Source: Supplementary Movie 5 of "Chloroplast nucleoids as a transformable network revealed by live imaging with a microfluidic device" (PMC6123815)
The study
The authors film chloroplast nucleoids (DNA-protein bodies) in the single-celled green alga Chlamydomonas reinhardtii, held in a microfluidic chamber under a confocal microscope. They compare wild type with the moc mutant, which lacks normal MOC1, a Holliday junction resolvase; its chloroplast was already known to hold one aggregated nucleoid that is shared unequally at division.

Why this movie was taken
It is a particle-tracking analysis of moc cells expressing HU:YFP, a nucleoid protein fused to YFP, apparently from the recording in Movie 4, which began after division. In that recording the left chloroplast had inherited the moc-type nucleoid. Red appears to be HU:YFP signal and cyan-blue the tracks of its movement; this is inferred from the matching figure. Chlorophyll is not shown. The supplement also mentions a surface plot, but the frames look like tracking. Single panel, about 2,400 times real speed; no clock or scale bar. The file repeats many frames.

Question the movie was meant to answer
Where and when do HU:YFP signals move, and does this differ between the two chloroplasts?

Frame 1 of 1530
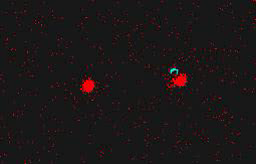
The chloroplasts of two moc cells, apparently sisters just after division, each hold their DNA in essentially one HU:YFP-labelled body. Chlamydomonas has a single large chloroplast with roughly 80 copies of its genome, which proteins such as HU fold into nucleoids. In wild type these are scattered as several small bodies, so each daughter usually gets a similar share. Recombination during replication joins genome copies at four-way Holliday junctions, and MOC1 normally cuts them. Without it, the copies probably stay linked, which would explain why the DNA clumps and is inherited unequally.

The chloroplast reported to have inherited the moc-type nucleoid shows a compact, round focus. Its neighbour's focus is similar in size but less regular, with a weaker lobe along one side, perhaps loosely packed DNA or HU not fully gathered into the main body. The only track drawn so far is a short arc beside this irregular focus, which could mark a small moving particle or just jitter in detecting a faint signal. Clipped brightness and the absence of a chlorophyll outline prevent comparing DNA amounts or placing the foci within the organelles. The tracking will test whether HU:YFP stays put or disperses, and whether the two chloroplasts differ.

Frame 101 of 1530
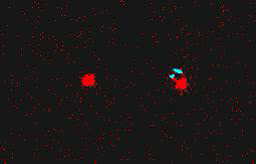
Both chloroplasts keep most of their HU:YFP in one compact nucleoid, so the aggregated DNA is neither splitting nor visibly dispersing. The two nucleoids creep in opposite directions by less than their own width. A shift of the whole field cannot explain this, but small rotations of the cells or chloroplasts could carry them passively.

Weaker signal moves beside both. At the right-hand nucleoid, tracks recur on the same flank and now form two short segments, which makes the jitter I suggested earlier less likely as the sole cause. In the companion recording of these cells (Movie 4), the weak HU:YFP there bends around a small round body without chlorophyll, so the particles may be held along its surface. In the left chloroplast, reported to have inherited the moc-type nucleoid, a fainter patch gathers beside the lower edge of the nucleoid, carries brief tracks, then meets that edge, leaving the nucleoid slightly pear-shaped. A tiny particle has probably joined it. Whether these particles carry DNA or only HU cannot be told from this marker, and none has travelled far from either nucleoid.

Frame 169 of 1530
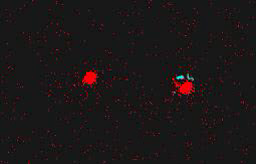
The right-hand chloroplast gathers more weak HU:YFP around its nucleoid while the main body stays whole: the surrounding signal rises by roughly 20–40%, with no matching fall in the core. Short tracks keep appearing and ending, first on the flank with the weak lobe, then briefly joined into one longer bent path, then farther round the side and finally across the neighbouring edge. Together they follow a curve of weak signal around a small dark gap. Movie 4 shows the gap as a round body without chlorophyll, possibly a pyrenoid (the body that holds most Rubisco). The particles probably jostle in the stroma around that body or on tethers, rather than being exported, though the tracker may be linking different faint spots into one path.

In the left chloroplast, tiny dots at the nucleoid's centre follow the compact body and show it hardly moving, apart from one fleeting mark beside it. It stays slightly pear-shaped, and no new material collects around it. Both nucleoids shift slowly with a shared sideways component, which could be drift.

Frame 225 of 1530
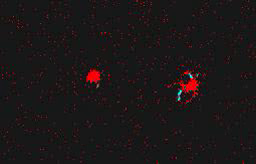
The right-hand chloroplast is adding weak HU:YFP around its nucleoid faster than before. The surrounding signal grows by about a third, while the core keeps its size and displayed signal, so this looks more like new material collecting than a core coming apart, although clipping could hide a small loss. The weak signal closes into a ring around the dark gap above the core, and an arc forms around a second, larger gap below it. In Movie 4 both gaps are round bodies without chlorophyll, so HU:YFP particles or thin DNA strands are probably spreading over their surfaces or through the stroma beside them. Tracks shift from the upper edge to the outer flank, disappear briefly, then return on nearly opposite sides, which favours several mobile pieces over one particle circling the core.

The left nucleoid stays compact, with only a central dot and then one short track at its edge, and gains no comparable halo. Both nucleoids shift the same way by a similar small amount, so that motion is probably drift, whereas the growing halo on the right is not.

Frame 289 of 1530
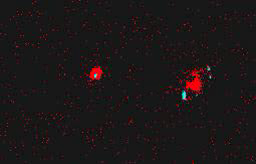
The right-hand chloroplast keeps building up HU:YFP around its nucleoid: the total displayed there is now about 40% above the start in Movie 4, while the left total is unchanged. Signal is therefore being added on the right, perhaps as HU is imported, binds DNA that was too thinly labelled to see, or moves in from above or below the focal plane.

After a lull, tracks on the lower outer flank return, branch, thicken into a tangle and shrink to one short segment, without leading away. They lie at one end of the arc below the core, which is still present, so it counts as structure and not noise. Repeated short steps there suggest particles jostling around the dark body or on a tether, though overlapping tracks would look the same. The ring above the core also persists, and its side nearest the core thickens and becomes continuous with it. Fainter tracks on the far upper side, a little beyond the halo, mark weak signal that reaches farther.

The left nucleoid stays compact. Its track is again a central dot, so the earlier edge track was not the start of dispersal.

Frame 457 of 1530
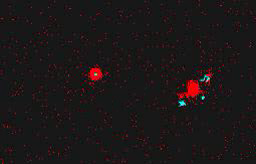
The right-hand nucleoid begins to grow by taking in the material around it. The ring of weak HU:YFP above it closes up onto the core, and a strand on the lower side becomes continuous with it. In Movie 4 the core's area rises by nearly half and its signal by about a fifth, while the surrounding halo stops increasing. Clipping makes the gain in signal a minimum.

Not all the material has joined. A particle condenses on the upper far side, rather more than a nucleoid's width from the core, and its track bends back on itself instead of leading away. Other particles cluster on the lower outer flank, where tracks end in a tangle, and a third short track appears below the core late on. Because these coexist, a single circling particle is ruled out. The particles and strand lie roughly on one line through the nucleoid, probably along a stromal path or a DNA fibre.

The left nucleoid stays round and almost stationary. A very faint spot appears a little over one nucleoid width from it late in this interval and stays there, so this chloroplast also has separate HU:YFP, but far less.

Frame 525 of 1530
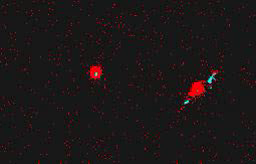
The right-hand nucleoid takes in the particle on its lower flank. The bright cluster under the tangle touches the core, broadens that corner and is no longer separate near the end, when the tangle vanishes and only a faint streak extends beyond. A short track later lies along this streak, closer to the core. The third track, below the core, fades early.

On the upper side the particle stretches toward the core and resolves into beads on a line, briefly joined to it by weak signal. Beads in a row suggest small nucleoids on a shared DNA strand or in one stromal channel. They could be moving inward or outward; the lower particle's loss of separation, with a core that is slightly larger than before, favours inward. No force is visible here.

The left nucleoid remains round with a central track. The faint spot just over one nucleoid width away persists, and the brief dots drawn near it show that the tracker only sometimes detects it.

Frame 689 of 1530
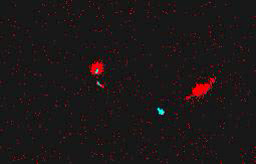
The right-hand nucleoid fuses with the beads on its upper side. The inner bead meets the core, then the outer one comes into contact, leaving a spindle-shaped body as the tracks on both sides fade. In Movie 4 the core gains about a tenth in signal while the surrounding halo falls by about 15%, as expected if particles join it.

A separate HU:YFP particle also appears about three nucleoid widths away. It starts as a barely visible dot and its signal rises roughly tenfold almost in place, drawn as a tight tangle. In Movie 4 it lies in the right-hand cell's chloroplast region, across a chlorophyll-free cleft from the main nucleoid. A new nucleoid is probably assembling there, perhaps as HU gathers on thinly spread DNA; rising into focus is also possible. No particle is seen crossing from the core. Whether the cleft already divides the chloroplast cannot be told from one plane.

The left nucleoid stays round, but the faint spot beside it about doubles in brightness and now carries a lasting track, so this chloroplast also has a small particle, though far less material.

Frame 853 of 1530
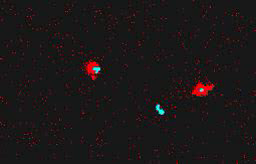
Both chloroplasts are consolidating their HU:YFP. On the right, the spindle shortens as the lower strand shrinks to a point and the upper bead to a stub, and a central dot shows the core nearly stationary. The surrounding halo falls by about a third while the core stays as bright, so the fused beads are probably being packed into one rounder body, though thin parts could also have tilted out of focus.

On the left, the small particle moves in and joins the nucleoid. It brightens and leaves its place just over one nucleoid width away. Its track lengthens toward the core along the rim of a round body without chlorophyll, seen in Movie 4. Then the gap closes and it remains as a bud on the core's underside. Because it was separate for so long, this is docking and not a new protrusion; a tether or a stromal path could have guided it. The left core also shifts sideways while the right stays put, so shared drift cannot explain it.

The distant particle persists and brightens a little, with HU:YFP at the growing end of its track. It creeps less than a nucleoid width without approaching the right nucleoid, which suggests confinement.

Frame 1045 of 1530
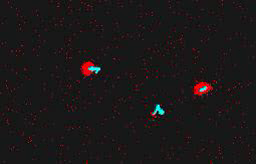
Both chloroplasts now hold larger compact nucleoids than at the start, because small particles have been absorbed. On the left, the bud sinks into the core, which becomes about a fifth larger in area and then creeps less than its own width away from its sister; the lengthening track mostly follows this whole-body motion. On the right, the upper stub shortens until the nucleoid is a smooth oval, roughly a third larger in area than at the start. Its track lengthens only slightly along the long axis, as expected if the body shifts or its centre of mass moves as the stub folds in.

Some material remains outside. A very faint spot appears off the upper tip of the right nucleoid and stays there, only sometimes tracked; it could be a last small particle yet to join, and no release is seen. The distant particle moves more clearly than before: HU:YFP extends a new branch from the old tangle, a little over half a nucleoid width long, turning away from the right nucleoid. The older branch is drawn only intermittently from partway through this interval, so tracks coming and going need not mean particles appearing or disappearing. The short, bent path still suggests confinement.

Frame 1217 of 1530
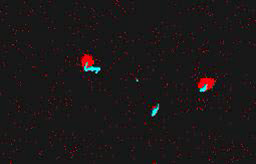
Both chloroplasts keep their HU:YFP in compact, enlarged nucleoids, and most of the late movement is passive. The left nucleoid first creeps about a quarter of its width from its sister while the right oval stays almost still. Near the end both cores shift the same way by about half a nucleoid width, and the distant particle shifts with them. The nearly equal steps point to drift or both cells moving together, not rotation of one chloroplast.

The distant particle is otherwise quiet: its signal stays at the end of the bent path, and its doubling back along the path is largely this shared shift. The path's older branch vanishes and returns with no matching change in HU:YFP, so it says nothing about the particle.

A new, tiny spot of HU:YFP appears between this particle and the left nucleoid. It is first weak, then slowly brighter, and it takes part in the shared shift, so it is probably a real small particle and not noise, although the tracker marks it only briefly. The faint spot at the upper tip of the right nucleoid lingers and is no longer separate after the shift. It may have joined the core, but that is not seen directly.

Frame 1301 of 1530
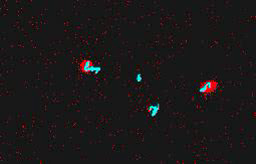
Both chloroplasts keep their main nucleoid compact, and nothing buds or spreads from either. After a brief pause the cores step the same way along one axis by about a third of a nucleoid width, again probably drift, and their tracks lengthen accordingly. Across that axis they move in opposite directions, so the distance between them grows by nearly half a nucleoid width. Drift cannot do that; the cells may be separating or spreading, or the nucleoids shifting within their chloroplasts.

The distant particle does something different. Near the end its HU:YFP shifts by about half a nucleoid width to the side facing away from the right nucleoid, against the shared step, and opens a new short branch. This independent movement fits a particle jostling within a pocket of stroma or on a slack tether.

The tiny spot between it and the left nucleoid also stays behind when the cores step, so it is not simply carried with them. It drops out of tracking at times, then returns as a dot and a very short track. It is probably a faint, barely mobile nucleoid. Weak HU:YFP near the right nucleoid recurs but is too faint to count as release.

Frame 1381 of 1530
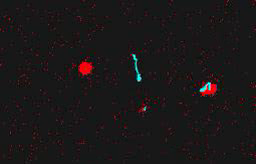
Both chloroplasts keep their main nucleoids compact, with no visible budding or dispersal. The cores shift slightly in the same direction, again probably by drift. The left core stays round even when its track vanishes at the end, so that loss is a break in tracking, not a loss of DNA.

The new behaviour is between the cores. The small particle that had hardly moved now travels almost two nucleoid widths along a nearly straight path. Weak HU:YFP first smears out beyond the old position, then appears at successive points along the line, with the track following behind, so this is a steady run and not two spots joined by the tracker. Movement that straight suggests a stromal channel, a DNA strand or the chloroplast edge guiding it; no force or structure is visible here. It slows near the end, when the path lengthens only slightly.

The distant particle continues away from the right nucleoid in short steps, with HU:YFP at its leading side. Its old track then gives way at times to a small mark beside that signal. It has now left its former tangle, so its confinement is looser than I described.

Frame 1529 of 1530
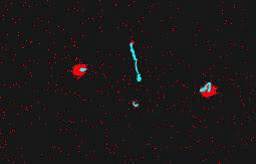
Small HU:YFP particles keep moving between the cores while neither main nucleoid disperses. The upper particle gains almost a nucleoid width of new path in short steps, with weak HU:YFP at its advancing tip, continuing its earlier run in the same direction. The distant particle's old tangle is briefly redrawn, then gives way to a small track that creeps about half a nucleoid width farther from the right nucleoid. It is now nearer the left nucleoid. It earlier lay in the right-hand cell's chloroplast region, but no outline is available this late, so where either particle now lies is uncertain.

The left core creeps about a third of its width away from its sister and becomes slightly oval near the end, while the right core barely shifts. These differing motions exclude simple drift, but chloroplast rotation or spreading, or constrained diffusion through stroma or on DNA tethers, could produce them.

Across the movie, weak HU:YFP gathered around the right nucleoid and then joined it, leaving a larger compact body, while the left nucleoid took in less. Movement now is mainly in small separate particles, whose DNA content remains unproven.

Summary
In *Chlamydomonas*, many copies of the chloroplast genome are packed by proteins such as HU into nucleoids. MOC1 normally resolves Holliday junctions and helps untangle replicated chloroplast DNA for even sharing [PMC13108849]. Without it, the DNA probably stays linked, which would explain the single clump in moc cells.

At frame 1, each of two chloroplasts, apparently in sister cells, holds one main HU:YFP body. Around the right one, weak HU:YFP builds up, curving around round chlorophyll-free bodies (frames 101–289), until the total there is about 40% above the start. It then condenses into particles on a line through the core, which fuse with it (frames 289–689). The resulting spindle rounds into an oval about a third larger in area than at the start (frames 853–1045). The left nucleoid stays compact and takes in one clear particle (about frames 689–900). Another particle appears three nucleoid widths from the right core by frame 689 and brightens in place. Late movement is mainly in separate particles between the cores (frames 1217–1529). The right nucleoid therefore grows by gathering surrounding material; the display is clipped, so the gain in signal is a minimum. With no clock or stated playback rate, only frame numbers are given.

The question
The movie largely answers this. HU:YFP movement is concentrated around the right nucleoid, mostly within about one to one and a half nucleoid widths, from frame 1 to about frame 689, and ends with the material joining the core. The left chloroplast has much less: a faint patch that joins early (by frame 101), and one particle that is faint by frame 457, approaches by frame 800 and merges by about frame 900. So the chloroplasts differ strongly in amount and timing, but particles join the nucleoid in both. Movie 4, the same recording with chlorophyll, runs to about frame 990 here. It confirms that the nucleoids are in separate chloroplasts and puts the distant particle in the right-hand cell, across a chlorophyll-free cleft from the main nucleoid. The upper particle, seen only later, cannot be assigned. Much late core motion is shared drift (clear at frame 1217). Clipping, faint detections and tracks that blink on and off limit speeds and amounts.

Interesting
First, the right nucleoid gains HU:YFP while the left total hardly changes (frames 1–689). I am confident of the gathering and fusion, less of the source. New HU binding to thinly spread DNA, DNA replication, or material entering the focal plane could all add signal. Three-dimensional imaging with a DNA dye would separate these, and MOC1-rescued cells would test dependence on MOC1.

Second, a particle brightens roughly tenfold in place, far from either core (about frames 540–690). In another moc cell (Movie 3), a chloroplast without a visible nucleoid also develops a small spot that persists. I am moderately sure this is local assembly of a new nucleoid, not export, since nothing is seen crossing from the core. Photoconverting one core would test origin, and a chlorophyll volume would show whether the cleft separates two chloroplasts.

Third, the upper particle runs almost two nucleoid widths in a nearly straight line (frames 1301–1381). The movement is clear; its guide is unknown. Imaging thylakoids and DNA together would show whether it follows a channel or a strand.

Fourth, the cores end about 40% farther apart than they began. In Movie 4 the paired chloroplasts widen by about 20% while the core separation grows by about 25% (to about frame 980), so spreading of the chloroplasts probably explains much of it.

